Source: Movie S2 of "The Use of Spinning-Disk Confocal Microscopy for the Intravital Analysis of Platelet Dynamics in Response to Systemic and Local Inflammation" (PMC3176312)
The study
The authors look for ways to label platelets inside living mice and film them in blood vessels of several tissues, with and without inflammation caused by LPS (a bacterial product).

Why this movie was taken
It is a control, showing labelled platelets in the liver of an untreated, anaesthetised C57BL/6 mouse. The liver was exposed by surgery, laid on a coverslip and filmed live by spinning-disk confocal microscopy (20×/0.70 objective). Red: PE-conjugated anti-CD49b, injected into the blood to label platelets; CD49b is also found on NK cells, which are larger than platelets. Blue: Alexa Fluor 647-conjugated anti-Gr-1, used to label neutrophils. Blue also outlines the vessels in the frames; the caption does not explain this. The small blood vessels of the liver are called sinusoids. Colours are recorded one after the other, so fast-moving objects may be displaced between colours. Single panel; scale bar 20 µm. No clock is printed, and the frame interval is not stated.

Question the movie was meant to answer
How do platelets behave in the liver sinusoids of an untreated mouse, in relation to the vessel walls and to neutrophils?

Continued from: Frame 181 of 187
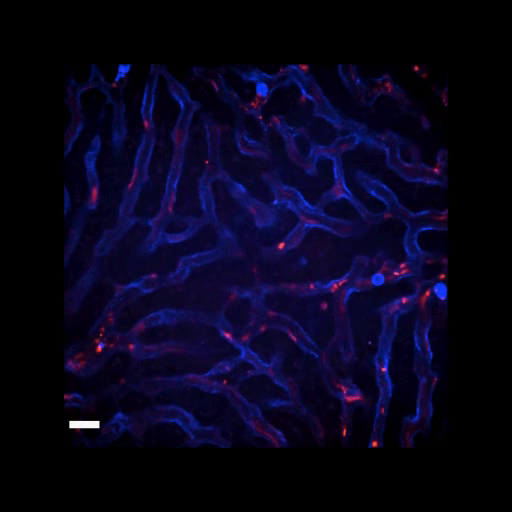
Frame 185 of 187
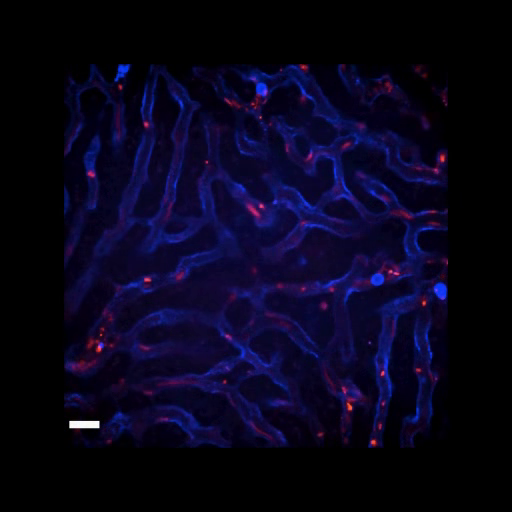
Flow again cleared most lumenal platelets in the single new view. The group at the branch point left of the central probable neutrophil has given way to a few separate spots, so it was another delay. On that cell's far side, the two newcomers have left but the held CD49b spot is still at the same site, now with a neighbour on the side toward the cell. This is the clearest case of a lasting hold near a neutrophil, although the spot lies several micrometres from the cell and may be attached to the wall or a Kupffer cell. A rod about 12 µm long and a compact spot arrived at the sinusoid end where platelets repeatedly slowed.

In the cluster farther down, the bar has gone and a bright spot lies below, but the faint Gr-1 profile remains. Platelets are probably exchanging around a resident cell there, which makes the bar more likely a transient platelet group.

The spot at the upper-sinusoid site has brightened again, and the small upper and lower wall puncta persist. Overall, platelets in this untreated liver mostly pass or pause; a few CD49b sites last, near neutrophils or on walls, though Kupffer-cell-held label cannot be excluded. Neither lasting occlusion nor neutrophil recruitment was seen.

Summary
Liver sinusoids carry blood between hepatocyte plates. Here, without LPS, they deliver platelets continuously and retain few. The 187 frames hold 31 distinct views with no stated interval, so times are frame numbers. Most CD49b streaks were replaced from one view to the next, with uneven delivery among branches. Gatherings at forks and bends, as at frames 66 and 143, soon cleared, so they were delays. About 30% of the bright CD49b signal lay at sites occupied in most views. The round Gr-1-positive cells, probably neutrophils, kept their places while CD49b beside them exchanged: the central cell's formed a band at frame 53, split by 59, almost vanished around 122–127, and included one spot fixed from 158 to the end. A dimmer leukocyte arrived by frame 86, was held over four views, shifted about 2 µm and had left by 110; strong Gr-1 then marked a lower cluster until 121. A different, faint Gr-1 profile there brightened slowly and is probably a resident cell. That cluster's CD49b enlarged at frame 44 and stayed larger. Small wall puncta stayed in place, the lower two dimming smoothly. I saw neither lasting occlusion nor neutrophil accumulation.

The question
In this untreated liver, most platelets pass through the sinusoids or pause briefly. A minority of CD49b sites persist on walls or near probable neutrophils, where individual spots come and go. The movie answers this partly. Transit is clear from lumen turnover throughout, and reversible contact with Gr-1-positive cells is supported by frames 152–175. Two comparisons from the same paper help. In the platelet-depleted liver (Movie S4), about 95% of the bright CD49b signal stays fixed, and its area, roughly 200 µm², is similar to the fixed part here. So turnover reports platelets, whereas fixed puncta need not: they may be label held by Kupffer cells. In the LPS-treated liver (Movie S5), dozens of Gr-1-positive cells fill the field and bright CD49b covers about six times more area, mostly persisting. These are single animals and display settings may differ. Firm adhesion here is not established: images are too sparse to follow platelets, sequential colours cannot prove contact, and slow brightening or dimming could reflect focus drift.

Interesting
1. Some sites are repeatedly occupied. The long upper sinusoid has a CD49b spot within about 2 µm of the same place in 27 of 31 views, with losses at frames 68–73, 98–103, 116–121 and 128–133. A second site, about 10 µm from the centre of the central neutrophil, was filled around frames 14–25, 32–55, 80–91, 134–157 and 182–187 and mostly empty between. A Kupffer cell or local narrowing may catch successive platelets. Confident of reoccupation, unsure of cause. Test with faster imaging, F4/80 labelling and Kupffer-cell depletion.

2. The probable neutrophils near platelets stay round and do not crawl, unlike the dim leukocyte. In other work, Kupffer cells tear fragments from antibody-coated iNKT cells crawling over them [PMC5585239], so anti-Gr-1 itself might engage Kupffer cells and help to hold these cells; some puncta could be engulfed material. This is a guess. Test in neutrophil-reporter mice without anti-Gr-1, with macrophage labelling.

3. A body about 4 µm across, outside visible lumens and carrying both labels, persists while both labels dim together (frames 1–185). It may be a cell fragment or label inside a macrophage, bleaching or leaving focus. Confident it persists, unsure of identity. Test with z-stacks, macrophage and platelet-specific GPIbβ labels, and isotype controls.

